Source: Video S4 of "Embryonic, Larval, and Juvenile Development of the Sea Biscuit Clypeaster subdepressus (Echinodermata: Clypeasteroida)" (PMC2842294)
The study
The authors collected adult sea biscuits in Brazil, induced spawning by KCl injection, fertilized the eggs and raised the offspring in filtered sea water, to describe and time development from the egg to the juvenile.

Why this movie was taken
It is part of the description of the early pluteus, a swimming larva with arms, at about 2 days after fertilization. Whole live larvae are filmed together with microalgae; the cultures used Dunaliella tertiolecta and Rhodomonas sp., but the species in this clip is not stated. No genetic change, stain or fluorescent marker is described; colours are those of the unstained specimens under light microscopy. Single panel. The printed label reads "1/2x (speed)", so playback is at half speed; there is no clock and no scale bar. A black arrow is drawn in the first frame; its target is not explained. Background brightness differs between the first and last frames, so there may be more than one shot (unsure).

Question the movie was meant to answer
What happens to microalgae that come near or into contact with an early pluteus larva?

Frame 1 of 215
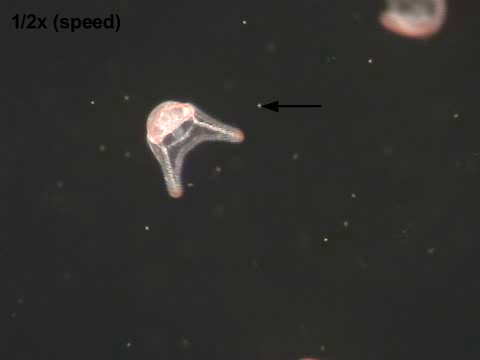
The early pluteus swims and gathers food with the same organ, a band of ciliated cells running along the edges of its arms and around the mouth. In other sea urchin and sand dollar plutei, these cilia drive water outward across the band. When a particle arrives, a short stretch of cilia briefly reverses its beat, holding the particle on the mouth side and passing it toward the mouth, where it may be swallowed or rejected. This clip tests whether a two-day-old larva can redirect algae in this way, or whether they simply drift past in its swimming current.

The larva in focus has a rounded body, probably filled largely by the gut, and two long arms, probably the postoral pair, spread around the mouth region. Bright rods inside the arms are the calcite skeleton that stiffens them and holds the ciliary band out in the water. Pigment is concentrated at the arm tips, probably in pigment cells.

Small particles, presumably microalgae, surround the larva. The arrow marks one still free in the water, beyond one arm tip and on its outer side, so it has not been caught. The cilia are not resolved, so their beat must be inferred from how the algae move.

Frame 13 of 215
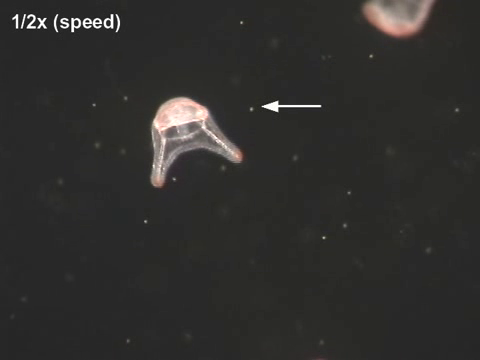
The larva is pivoting in place while water flows toward it and carries the marked alga along. Its body and both arms turn together by roughly 20 to 25 degrees with almost no change in the spread between the arms, as expected if the skeletal rods hold them rigid and the whole animal turns as one. The torque probably comes from unequal ciliary thrust on its two sides.

The marked alga moves toward the larva and gains speed, while most distant particles barely shift. That fits a current that strengthens close to the ciliary band, although the alga's own swimming could contribute. It is still free in the water: the turning arm has swung its tip away, leaving the alga level with the body on the arm's outer side. Another particle just inside the opposite arm tip moves along with that arm, probably carried in the water around it. Neither path shows ciliary reversal or capture.

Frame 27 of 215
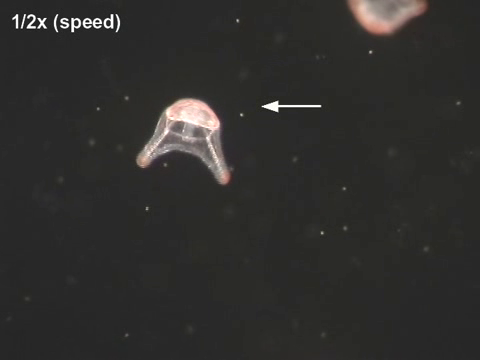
The larva keeps turning the same way, by roughly another 30 degrees, while its ciliary current draws in water from more than one side. The arm tips stay the same distance apart as the body swings one way and the arms the other, so it still turns as one rigid unit with little net travel, probably driven by uneven ciliary thrust.

The marked alga's distance from the flank roughly halves, partly because the body swings toward it. The alga also moves inward, against the slight drift of most distant particles, and another particle beyond the arms approaches their open side. Both fit local inflow, although algal swimming remains possible. The marked alga's approach is now steady, slowing slightly at the end, so its earlier gain in speed has not continued.

The particle inside one arm tip follows but lags, as expected if water is dragged along with the arm. The other arm sweeps across a blurred particle, which reappears on its outer side; it probably lay at another depth. No capture is visible.

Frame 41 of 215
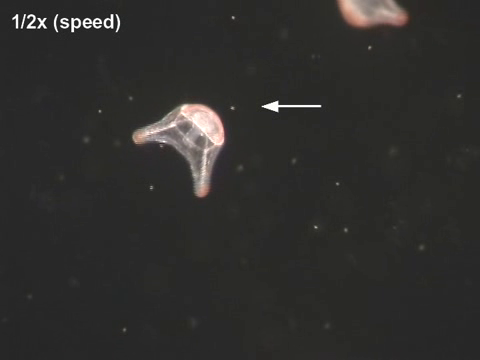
The ciliary current now brings a second particle, rather than the marked alga, to the larva's feeding edge. The larva pivots another 30 degrees or so with its arm spread unchanged. The particle inside one arm tip no longer just follows the arm: it shifts toward the body relative to the tip and ends against the arm's inner margin, where the ciliary band should run. This may be contact, but it could instead lie at another depth, and the turning arm itself closes part of the gap. No reversal or transport to the mouth is visible.

Another particle moves toward the open space between the arms, several times farther than most distant ones drift, strengthening the case for inflow toward the mouth side.

The marked alga's gap from the body shrinks by about another third, through its own movement and the body's swing. The turn has placed it beside the rounded rear of the body, away from the mouth, so getting closer has not yet improved its chance of capture.

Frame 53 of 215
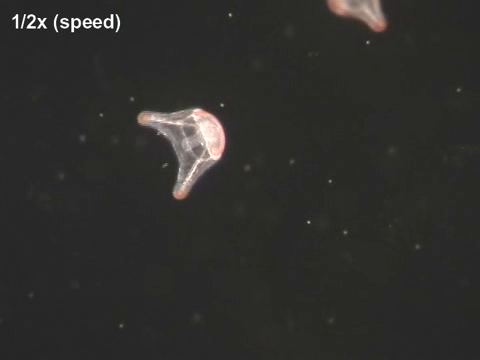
The larva's current now draws a particle straight into the space between its arms, the clearest sign so far of inflow on the mouth side. This particle gains on the mouth region, speeding up and bending inward, and covers several times the distance of most particles farther away. Some algal swimming could add to this, but the direction fits cilia pulling water between the arms before pushing it out across the band.

The larva turns another 20 to 25 degrees with its arm spread fixed. The particle at one arm's inner margin now keeps pace with the sweeping arm, where earlier it lagged, so contact or brief retention by the ciliary band is more likely. It does not advance along the arm toward the mouth, so ciliary reversal and capture remain unproven.

The marked alga closes in more slowly and is still free. The turn brings the outer base of an arm toward it, so it is less directly behind the body than before but still outside the mouth region.

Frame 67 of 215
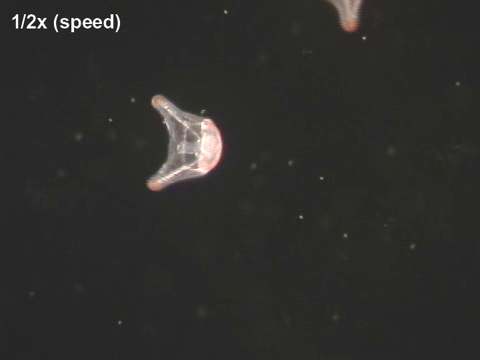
The larva's current has now carried the particle between the arms onto the inner edge of the second arm, so both arms have a particle at their feeding margin. The particle's inward advance stops there, and as the arm sweeps round it shifts slightly toward the tip rather than the mouth, becoming indistinct against the arm by the end. Contact with the ciliary band is likely, but retention and escape remain equally possible. The particle on the first arm stays a constant distance from that tip through another turn of roughly 25 to 30 degrees. That favours its being held on the band, although nothing shows transport to the mouth.

The marked alga speeds up again and curves past the rear of the body to a narrow gap outside the first arm's base. Ciliary flow close to the body probably draws it in, with the turn and perhaps its own swimming helping. A further particle beyond the tips moves toward the open side against the general drift, supporting continued inflow.

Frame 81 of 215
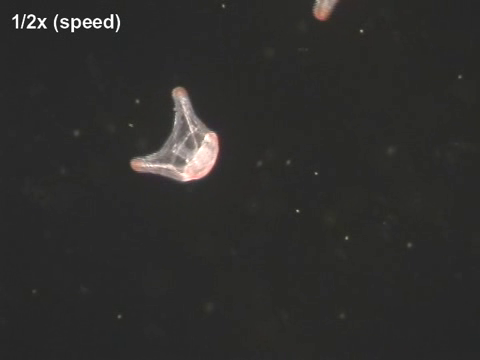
The marked alga now reaches the larva at the outer base of the first arm and keeps going, across the arm instead of stopping at its edge. It meets the outer margin early in the interval, through its own inward movement and the arm sweeping over its position. It then remains traceable as a small bright spot that moves inward over the arm's base and ends near the skeletal rod. It travels about six times farther than most distant particles. It must be passing close above or below the transparent arm, or along its surface. Neither retention by the ciliary band at the margin nor swallowing is seen.

The particle at that arm's inner margin stays close to the same distance from the tip as the larva turns nearly another 30 degrees. This strengthens the case for retention on the ciliary band, but it still makes no progress toward the mouth. The particle that reached the second arm can no longer be followed, so its fate is open.

Ciliary inflow continues: another particle heads for the space between the arms, moving several times farther than its neighbours, although algal swimming could add to this. The unchanged arm spread again shows a rigid larva pivoting.

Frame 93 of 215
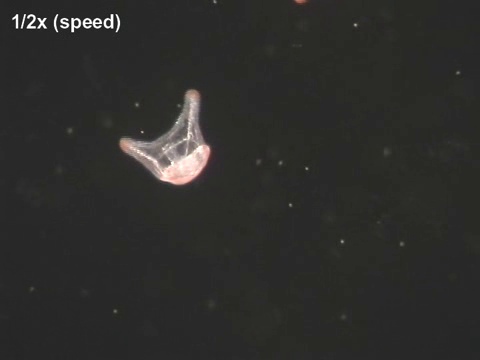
The larva's current draws another particle up to the entrance between its arms, while the one thought to be held on the first arm now seems to be coming loose. The arm sweeps on, and a gap opens between its inner margin and that particle, which lags and ends slightly out of place relative to the arm. This weakens the earlier case for retention: it was probably carried in the water dragged along by the arm, although it may still lie within reach of cilia too fine to see here. It has made no progress toward the mouth.

The incoming particle moves inward against the general drift, as ciliary suction would produce, then slows as it reaches the line between the arm tips. The second arm sweeping toward it closes part of the gap, and algal swimming could contribute.

The larva pivots roughly another 26 degrees with its arm spread unchanged. The marked alga is hard to separate from the bright skeletal rod at the first arm's base. Faint traces suggest that it passes the rod and reaches its inner side, still moving across the larva and not toward the arm tip or out again.

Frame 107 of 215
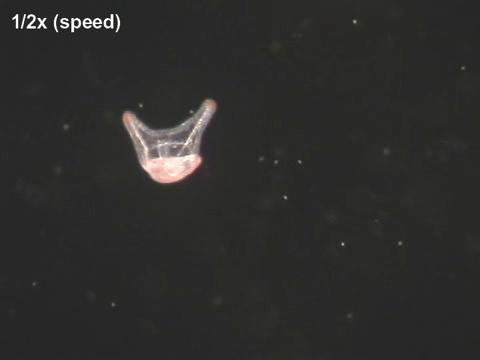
The marked alga now crosses the clear region between the arm bases, while the larva's turning brings its second arm onto the particle at the entrance. The marked alga comes clear of the first arm's rod early in the interval. It then moves steadily toward the midline, where the pale tube running from the body toward the mouth is probably the oesophagus. It still travels about four times farther than most distant particles, so local flow or its own swimming moves it. It shows no turn toward the mouth.

The particle at the entrance shifts only slightly toward the second arm; the arm does most of the closing. They meet just inside the tip early in the interval, and the particle then becomes lost against the arm. It may be held by the band, or be passing at another depth, so this is probable contact, not proven capture. A further particle, now close to that arm's tip, edges inward against the general drift.

The particle beside the first arm follows the sweep at almost the same distance from the tip and margin. The larva turns about 27 degrees with its arm spread fixed.

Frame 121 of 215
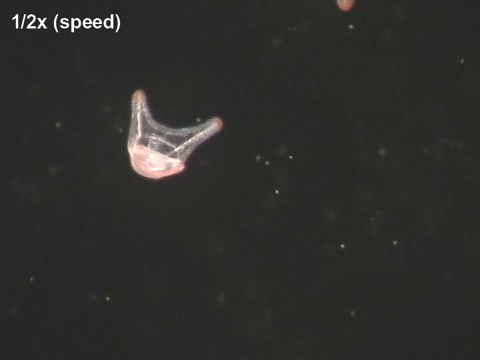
The marked alga passes the larva's midline without being taken in. It crosses the line of the tube that is probably the oesophagus, about halfway along the clear region, and continues toward the second arm's base without stopping or turning toward the mouth. It travels about five times farther than most distant particles, as expected if it is swept along close to the larva, although it may also swim. Whether it passes on the oral or the opposite face cannot be told.

The second arm apparently sweeps past another alga instead of holding it. A particle emerges early on that arm's outer side, about midway along it, and the gap grows as the arm moves on. It is probably the one lost against this arm earlier. It then moves away roughly three times faster than the general drift, so outgoing ciliary flow may be pushing it, or it may have passed at another depth. The tip next sweeps onto another particle, which vanishes against it, leaving contact or capture unresolved.

Through a turn of about 27 degrees, the particle inside the first arm keeps almost exactly its place relative to the tip and moves against the general drift. Retention and water dragged along with the arm both fit. A pigmented tip appears at the field's edge, probably the other arm of a neighbouring pluteus in view earlier.

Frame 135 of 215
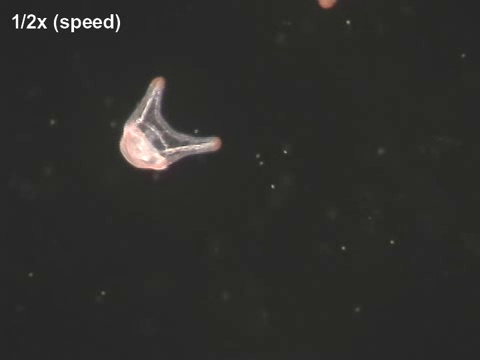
The marked alga finishes crossing the larva's clear middle and reaches the base of the second arm, where the bright skeleton and body tissue hide it near the end. Relative to the larva it has moved from the first arm's outer base almost to the second's, past the probable oesophagus. It now travels about seven times farther than most distant particles. Nothing held it on the way.

The larva seems to be carrying the alga inside its first arm in the water around that arm, rather than gripping it with its ciliary band. Through another turn of about 27 degrees, with the arm spread unchanged, this particle follows the arm against the general drift but lags slightly. It ends a little farther from the inner margin and from the tip, which argues against firm retention, and shows no transport to the mouth.

As the body swings aside, it uncovers a faint, blurred particle beside its rear, probably at another depth. The particle outside the second arm falls farther behind. A faint spot appears on that arm's outer margin late on and may be the one lost against its tip, which would mean it also passed by. The pigmented tip moves much faster than the drift, supporting a second swimming larva.

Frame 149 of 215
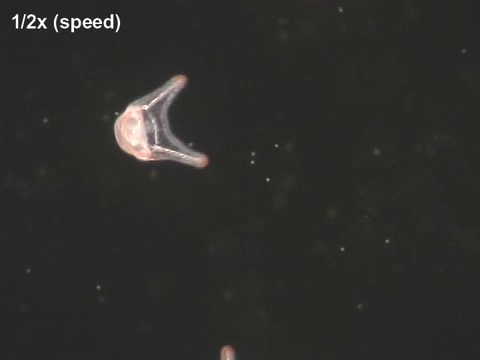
The marked alga leaves the larva on the opposite side from where it arrived, uneaten. It emerges sharply focused at the second arm's outer base, where its path and speed across the clear middle lead, although bright tissue hides it for a few frames just before. It moves fast until it is clear of the body, then slows sharply beside the rounded rear. Fast motion only close to the larva suggests that the animal's own ciliary flow carried it past, although a burst of swimming would look similar. Its meeting with the arm was therefore an encounter without capture.

The larva keeps sweeping its arms through the water, and the alga inside the first arm again looks close enough to touch its ciliary band. Over a turn of about 24 degrees, with the arm spread unchanged, this alga keeps up with the arm and its gap from the inner margin narrows. Simple lagging behind the arm would have widened that gap, so local inflow or the alga's own swimming probably brings it back. It still does not travel toward the mouth.

The first pigmented tip leaves, and another, containing what is probably a skeletal rod, enters from the opposite side, probably belonging to another pluteus.

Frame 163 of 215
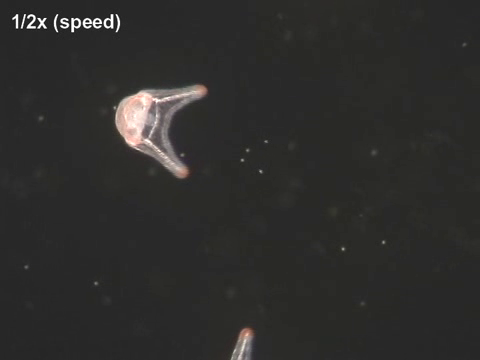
The larva's current is now probably pulling a loose group of four algae toward the space between its arms. They move inward about two to three times farther than most distant particles. They also spread apart slightly and take different paths, as expected if local flow varies or the algae swim. None has reached the arms.

Through another turn of about 27 degrees, with the arm spread unchanged, the alga inside the first arm follows it, moving several times farther than the general drift and ending slightly nearer the tip. That fits retention or water dragged along with the arm, but still shows no transport to the mouth.

The marked alga, having passed the larva, now moves little more than the drift, while the turn brings the rear of the body beside it. Its slowing once clear of the arms favours local flow over steady swimming as the cause of its fast crossing. Nearness to the rear has not led to capture. More of the rod-bearing arm enters, strengthening its identification as another pluteus.

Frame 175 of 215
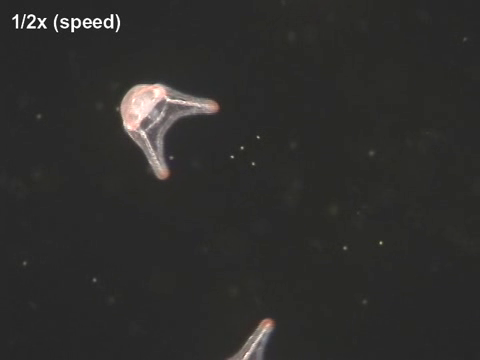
The larva's cilia probably keep pulling the four algae inward, while its turning swings the second arm toward them. They move about two to four times farther than most distant particles, along different paths, and the leading ones are now closer to that arm's tip than to the first arm's. None has made contact, and their own swimming could contribute.

The larva pivots roughly another 22 degrees with its arm spread unchanged. The alga inside the first arm keeps almost the same place relative to the tip, moving several times farther than the drift. Its stable position still fits weak retention or water carried with the arm, without transport to the mouth.

The marked alga at the body's rear now moves against the drift, following the receding body. Because it does not turn with the surface, local flow toward the body is likelier than adhesion.

The neighbouring pluteus's arm tilts in the same rotational sense, so pivoting may not be peculiar to the focal larva.

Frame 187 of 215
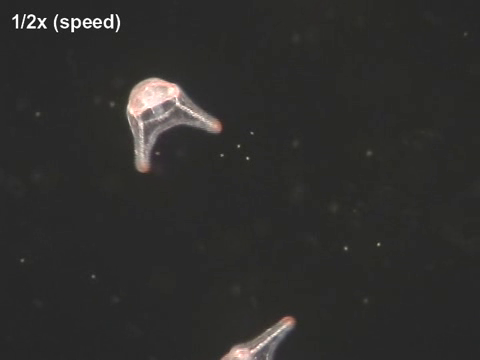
The larva now brings its leading prospective food close mainly by pivoting: its second arm sweeps toward the nearest of the four algae, roughly halving the gap to the tip, while that alga moves inward along a different path. It travels about three times farther than most distant particles and the other three move less, consistent with ciliary inflow that weakens with distance, although unequal algal swimming would look similar. All four remain outside the arms.

The alga inside the first arm keeps almost the same place through another turn of about 24 degrees, with the arm spread unchanged. Its slight shift away from the tip is too small to count as transport to the mouth.

The marked alga, behind the body, now moves away from it, faster than the drift, so my last note's inflow toward the body looks doubtful. Outgoing ciliary flow or algal swimming could explain this.

The neighbouring arm turns further in the same sense, and brighter tissue at its base, probably the body, strengthens its identification as another pluteus.

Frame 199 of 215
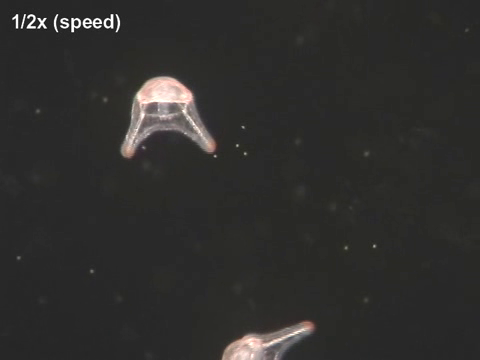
The larva's turning now does most of the work of meeting food. Its second arm swings to within a short gap of the leading alga, cutting the distance to about a third, while that alga moves inward much less. It lies just beyond the tip and has not visibly been touched or caught. The other three algae move unequally: the next closest hardly shifts, while a farther one moves most, toward the arm's outer side. My last note's inflow weakening with distance now looks too simple, and swimming by individual algae probably contributes. The turn also leaves these three outside the second arm, off the line into the mouth side.

Through another 22 degrees or so, with the arm spread unchanged, the alga inside the first arm follows it and slips slightly toward the tip, the opposite of transport to the mouth.

The marked alga keeps moving away behind the body faster than the drift, supporting outgoing flow or swimming. The neighbour's rounded body has entered with its turning arm, so it is clearly another pluteus.

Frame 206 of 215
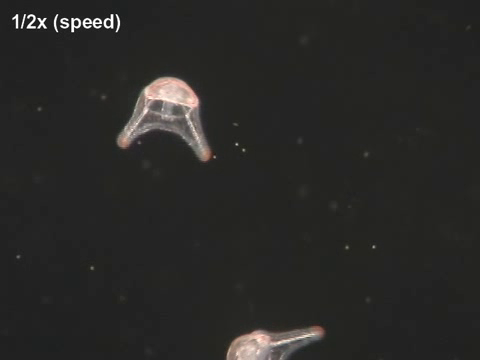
The second arm now sweeps past the leading alga, so the larva's closest approach to this group ends in an encounter without visible capture. The turn, roughly 13 degrees with the arm spread unchanged, carries the pigmented tip by while the alga barely shifts. The alga stays within a narrow gap of the tip but passes from just beyond it to its outer side, away from the mouth. Cilia too fine to see may have touched it, but they neither held it nor drew it across the band.

Of the other three algae, two move little more than the general drift, while the farthest from the tip heads much faster toward the arm's outer side. Such different motion between close neighbours favours that alga's own swimming, although flow could vary with depth.

The alga inside the first arm again follows it, slipping slightly toward the tip and not toward the mouth. The marked alga, behind the body, now moves little more than the drift, so its fast departure has not continued.

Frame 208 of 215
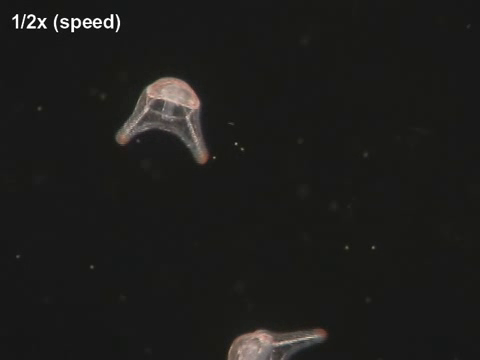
The larva's second arm leaves the leading alga behind, confirming that this close approach did not end in capture. Over a turn of only about 4 degrees, the tip swings away while the alga shifts no more than the slow drift around it, so their gap widens on the arm's outer side. The ciliary band shows no sign of pulling it back or across. Passage just beyond the cilia's reach is the simplest explanation, although a brief contact too fine to see remains possible.

The alga inside the first arm turns with it and keeps nearly the same place, which still cannot separate weak retention from carriage in the surrounding water.

The fast alga continues toward the second arm's outer side, several times faster than its two nearest neighbours and smeared along its path by its speed. This persistence further favours swimming. The whole scene dims evenly, so this is not pigment cells changing.

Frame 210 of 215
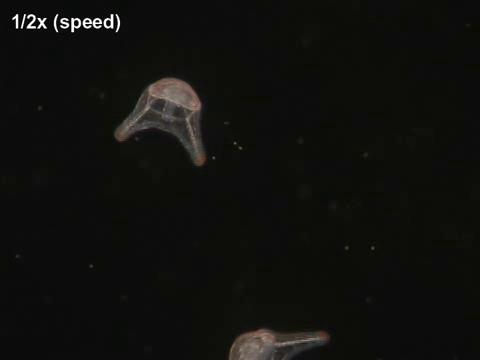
The larva keeps pivoting, by about another 4 degrees with its arm spread unchanged, and takes its second arm farther from the leading alga. That alga barely moves beyond the slow drift, so the widening gap comes almost entirely from the arm turning away. Neither a pull back toward the ciliary band nor capture is visible.

The two algae just behind it now move toward the second arm's outer side about three times farther than most distant particles, and the fast one covers two to three times more again in nearly the same direction. That common heading leaves room for local ciliary inflow as well as swimming, so my last note leaned somewhat too far toward swimming alone. Yet the leading alga, nearest the tip, hardly responds, which a simple inflow toward the arm would not predict.

The alga inside the first arm turns with it and keeps its place, with no transport to the mouth. The neighbouring pluteus also turns on in the same sense.

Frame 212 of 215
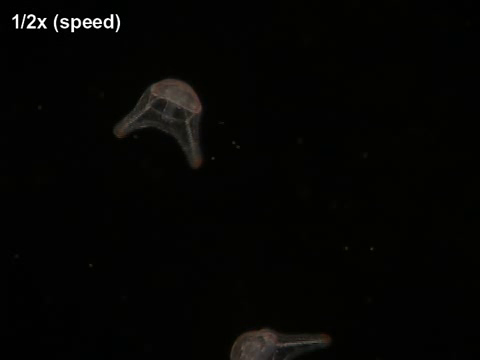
The larva goes on pivoting as a rigid unit, by about another 4 degrees, and carries its second arm a little farther from the leading alga. That alga shifts hardly more than the general drift, so the ciliary band still shows no visible pull on it, and the missed encounter stands.

The two algae behind it no longer behave alike. One moves little more than the drift and the other two to three times farther, which narrows the space between them. The fast alga again travels farthest, toward the second arm's outer side. The shared heading still allows for inflow, but such different speeds in close neighbours favour some swimming, or flow that varies with depth.

The alga inside the first arm keeps its place near the tip, with no transport to the mouth. The neighbouring pluteus also keeps turning in the same sense. The distant particles fade with the dimming scene, so their loss from view is not ingestion.

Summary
The early pluteus feeds and moves with one ciliary band, which skeletal rods hold out in the water. In other echinoderm larvae, contact with food causes brief local ciliary reversals (PMC7017327). Here the cilia are not resolved, so their action is inferred from particle motion. Times are frame numbers, as no clock is shown.

The larva pivoted in one direction with its arm spread fixed, about 2 degrees per frame, probably through unequal ciliary thrust. It completed a full turn by about frame 180, ending only about a third of its arm spread from where it began. Inflow was clearest at frames 41–67, when particles moved between the arms faster than the distant drift. The marked alga reached the outer base of the first arm at frames 71–73, crossed the larva past the probable oesophagus at about 113–121, and emerged at the second arm's outer base by 141. The second arm apparently swept past another particle at frames 97–109, and four algae moved toward that arm from frame 149. It passed the leading one at frames 199–206 without visible capture. The dimming from frame 206 is a fade-out.

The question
For the marked alga the movie gives a fairly clear answer: it is drawn to the larva, passes close over or under it, and leaves uneaten. It moves about four to seven times faster than the distant drift while crossing (frames 67–141), does not stop at the ciliary band or turn toward the mouth, and slows to near the drift behind the body (frames 149–163). Two short stretches against bright skeleton and tissue (about 85–91 and 133–141) are joined by matching path and speed. Other algae are also drawn or swept toward the arms. One lost against the second arm at frame 97 probably re-emerges on its outer side at 109, and the leading alga of the group of four is left behind (frames 199–212). Two more that vanish against the second arm (frames 65–67 and 113–115) have no certain fate, though the later one may reappear on its outer margin at 131–137. One particle stays inside the first arm throughout. No alga is seen going to the mouth or being swallowed. This fits a larva not yet feeding, and another clip of the study is titled as a pre-feeding early pluteus, but the feeding state of this animal is not shown.

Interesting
1. The marked alga is fast only near the larva (about 2 frame-widths in a thousand per frame is not needed to see this: its speed falls roughly fivefold after frame 143). Ciliary flow along the surface is the likeliest carrier, with swimming as the alternative. I am confident of the path, not of which face it crossed. Focusing through the larva, or filming inert beads, would decide.

2. The particle inside the first arm accompanies it through more than a full turn, staying near the tip (frames 1, 67, 135, 187 and 212). Water dragged along should let it slip further behind, so a weak tether, perhaps mucus or ciliary holding, or a trapped eddy is possible. I am confident of the association, not of its cause.

3. The larva pivots with little travel, and larvae at two edges of the field turn in the same sense (frames 1–87 and 149–212). A shared cause, such as a nearby surface or a consistent asymmetry of beating, is likelier than chance, but this is a guess. Filming free larvae at several depths, with and without algae, would test it.

4. Neighbouring algae move at very different speeds near the second arm (frames 199–212). I am moderately sure flow alone is insufficient. Comparing live algae, killed algae and beads in three-dimensional tracking would separate flow from swimming.

